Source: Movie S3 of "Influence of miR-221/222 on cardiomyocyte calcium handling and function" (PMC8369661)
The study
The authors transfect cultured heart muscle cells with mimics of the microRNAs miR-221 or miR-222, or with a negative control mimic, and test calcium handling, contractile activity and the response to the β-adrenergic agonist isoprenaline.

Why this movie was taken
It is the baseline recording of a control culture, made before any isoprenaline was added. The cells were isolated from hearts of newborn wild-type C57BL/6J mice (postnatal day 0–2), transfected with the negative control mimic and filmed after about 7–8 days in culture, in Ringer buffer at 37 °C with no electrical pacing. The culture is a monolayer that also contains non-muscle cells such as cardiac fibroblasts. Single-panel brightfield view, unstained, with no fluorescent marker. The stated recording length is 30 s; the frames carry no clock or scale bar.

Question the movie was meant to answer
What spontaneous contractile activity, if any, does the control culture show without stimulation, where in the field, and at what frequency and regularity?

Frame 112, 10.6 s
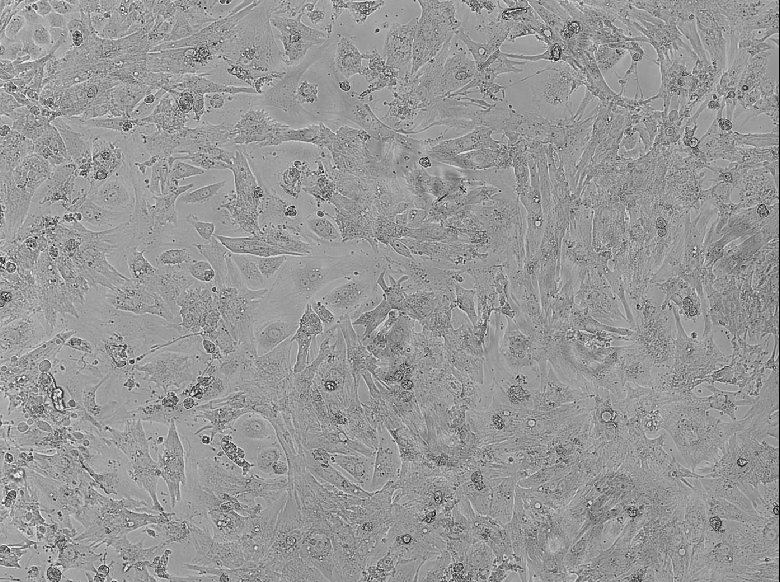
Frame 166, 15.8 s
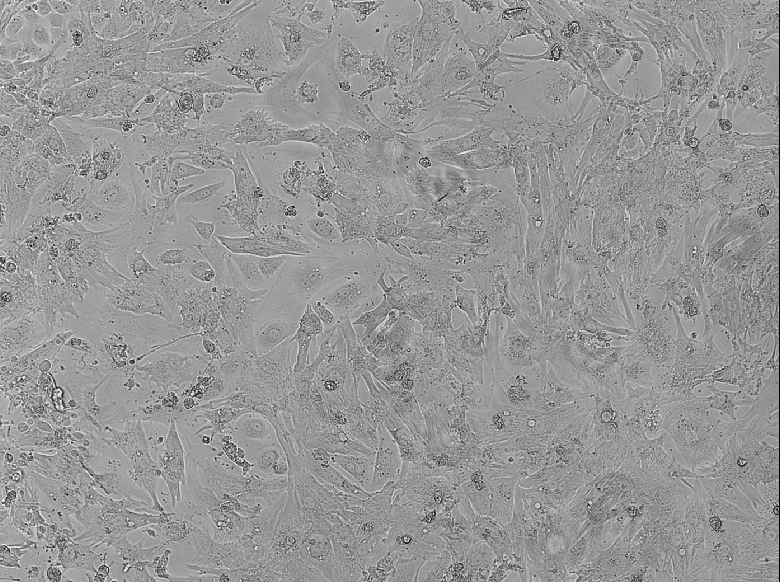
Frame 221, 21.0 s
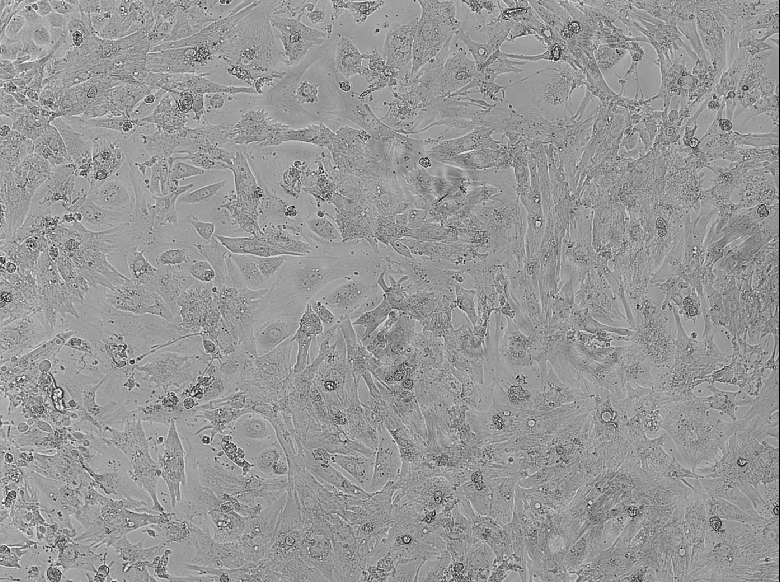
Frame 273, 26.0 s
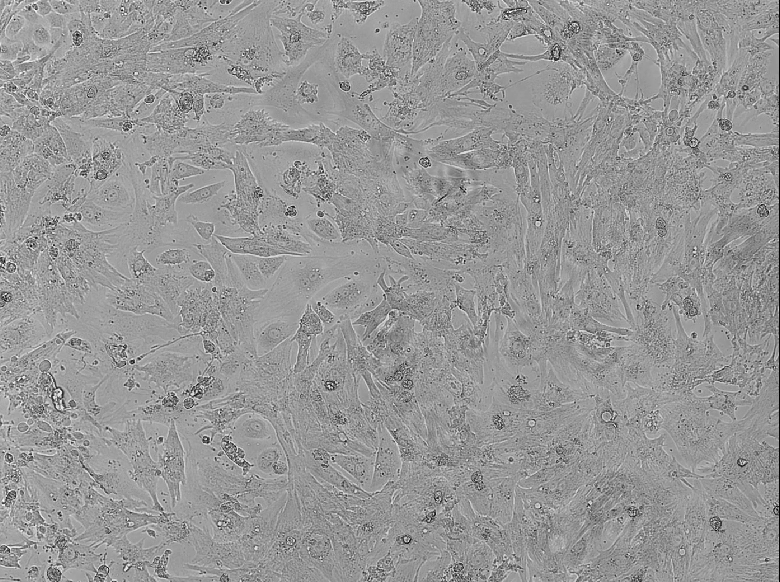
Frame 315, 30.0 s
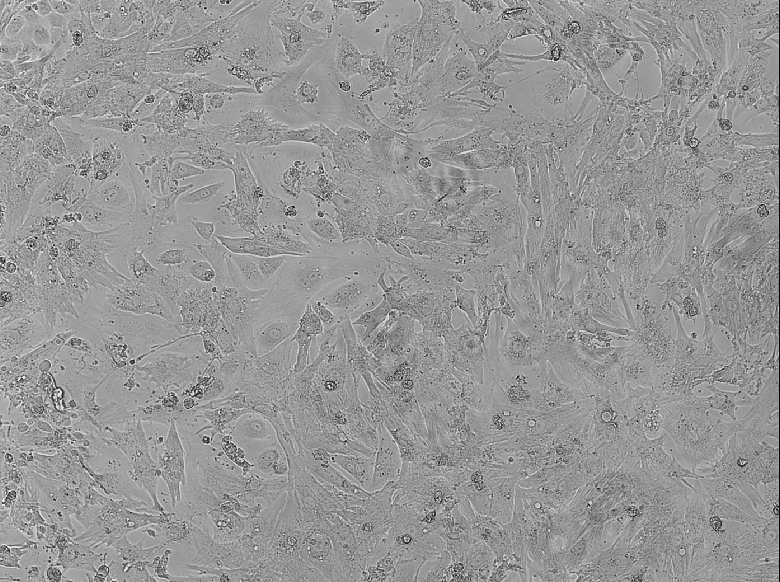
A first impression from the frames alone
Without any agonist, the shared rhythm holds steady for about 16 s, then becomes about a fifth faster. Seen: mean intervals are about 0.66, 0.65 and 0.66 s in the first three stretches, then 0.58, 0.55 and 0.54 s (near 91 rising to 111 per minute). The beat marks in the kymograph also crowd together late in the movie. Every group follows the change. The plateau followed by a shift looks more like a change in the pacemaker's state than a uniform ramp, though the coarse averages cannot prove a step. Inference: possible causes are pacemaker cells reaching threshold sooner, a shift of the leading site, warming, light, or recovery from the buffer change. The background does not mention a baseline drift, and one this large could be mistaken for part of an isoprenaline response.

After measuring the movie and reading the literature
Untreated heart cells sped up mid-recording
In one recording of a sheet of newborn mouse heart cells, with no drug added, the whole field beat at about 91 beats per minute for roughly 14 seconds, then sped up over about six seconds to about 110 per minute; why it did so is not known.

Two tests came out short, so they come first. The original frame times are not available, so uneven camera timing cannot be ruled out. A search for a change in where beats begin was not significant (p = 0.069). The speed-up itself is seen; its cause is untested.

What is seen comes from one baseline recording. This untreated monolayer beats as a unit. Over the first 15 s the mean interval between its 49 timed beats is 0.657 s, about 91 beats per minute; from 20 s on it is 0.545 s, about 110 per minute. Of 309 active blocks, 306 make the same change. A uniform ramp fits much worse than two plateaus, and the best of the models tried has the change running from about 14 to 20 s. The first reader saw a real feature of the movie, though not a sharp break at 16 s.

Contractions also became shorter, as a slower camera would make them appear. Simulating such a fault gives slightly more shortening than observed, and simulating no change gives much less, so the data fall between the two and nearer the fault. Against a fault, there are no repeated frames, no growth in scatter and no larger jumps late. In one isoprenaline recording of this dish the interval changes 1.7-fold with equal beat sharpness, although that is near the sampling limit.

I favour ordinary wandering of the pacemaker rate. Both isoprenaline recordings of this dish that I opened switch between fast and slow beating, which may be the drug's effect. None of the five other movies shows this plateau and rise. Settling after the wash is the main biological rival, because the cells had only about two minutes before filming.

The paper counts beats per 30 s and plots only the first 10 s of this movie, inside the early plateau. I found no mention of the acceleration. The nearest known work describes untreated mouse cultures with irregular intervals, runs of fast beats and switching origins (PMC9541716), so this is one more example of known behaviour. The practical point is modest: the change is smaller than this dish's isoprenaline response (49 beats to about 84), but the plotted 10 s does not represent the whole baseline.

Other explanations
1. Settling after handling (warming or recovery from the Ringer wash): about 18%. For: about 1 min acclimatisation plus 60 s in Ringer, chamber plate 38 C and lid 42 C. At 0.026-0.16 Hz per degree (human iPSC cells), +0.31 Hz would need about 2-12 C there. Against: flat for 14 s, change within 6 s, flat again. No temperature log, so untested.
2. Uneven frame timing or dropped frames: about 15%. For: 315-328 frames per nominal 30 s; beats shortened along with intervals; two shape tests could not exclude it (width 0.885 [0.839-0.933], area 0.870 [0.829-0.916]; template 0.90 against 0.88 in a synthetic timing control). Against: in a matched simulation a pure timing change of 0.845 gives width 0.835-0.915 and area 0.815-0.882, no change gives 0.974-1.095 and 0.952-1.017; observed 0.916 and 0.898 lie just outside both, nearer the timing case. No extra width scatter late, no larger jumps (4.33 against 4.46 grey levels), and in S4 beat sharpness is equal (0.208) while the interval changes 1.7-fold, though near the sampling limit.
3. Light exposure: about 7%. Several movies speed up around 17-22 s, but the ISO movies slow first and S6 shows no such rise. Untested.
4. Shift of the leading site, a sub-case of the best explanation, about 10%: see novel_case.

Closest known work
PMC9541716 (opened in part), the nearest: untreated murine ventricular monolayers, irregular inter-beat intervals with occasional runs of short intervals, frequent abrupt changes of the site of origin. Same: spontaneous rate wanders in untreated mouse cultures. Different: 15 min electrode recordings; no single plateau-to-plateau rise described in the parts read. What is left as new is only this one timed example.
PMC4452796 (opened in part): rat monolayers, 30 s videos at 37 C, interval SD median 0.19 s on glass; several sites can take over within 30 s on PDMS. Reports SD, not change points; its drug-free controls lacked time-dependent effects over minutes, which mildly counts against drift being universal.
PMC8920264 (opened in part): pacemaker translocations between quiescent periods in stem-cell-derived sheets; no rate step tied to them in the passages read.
PMC10098744 (opened in part): temperature dependence of beating in human iPSC cells; bears on warming only.

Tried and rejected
- Leading-site shift: 14 of 309 blocks above |z| 3.5 and slightly lower map agreement across the change (0.55-0.65) than within (0.75, 0.84), but permutation p = 0.069: not shown.
- Beat shape as an internal clock: template scaling could not separate a synthetic timing change; simulation places the data between timing change and no change.
- Lamp flicker as a clock: the periodic brightness at 0.25 and 0.5 cycles per frame, with a break near frame 250, looks like video compression.
- An independent beating cell as a clock: blocks near 2.6 Hz are low-amplitude.
- Regression lag map: unstable late (halves r -0.54), replaced by onset timing.
- Interval alternation (lag-1 r -0.66, -0.79): partly expected from timing error; not pursued.
- S5 beat sharpness differs between fast and slow parts (0.208, 0.116), confounded by beats only 2-3 frames apart; not used.
- Search on light effects found nothing relevant.

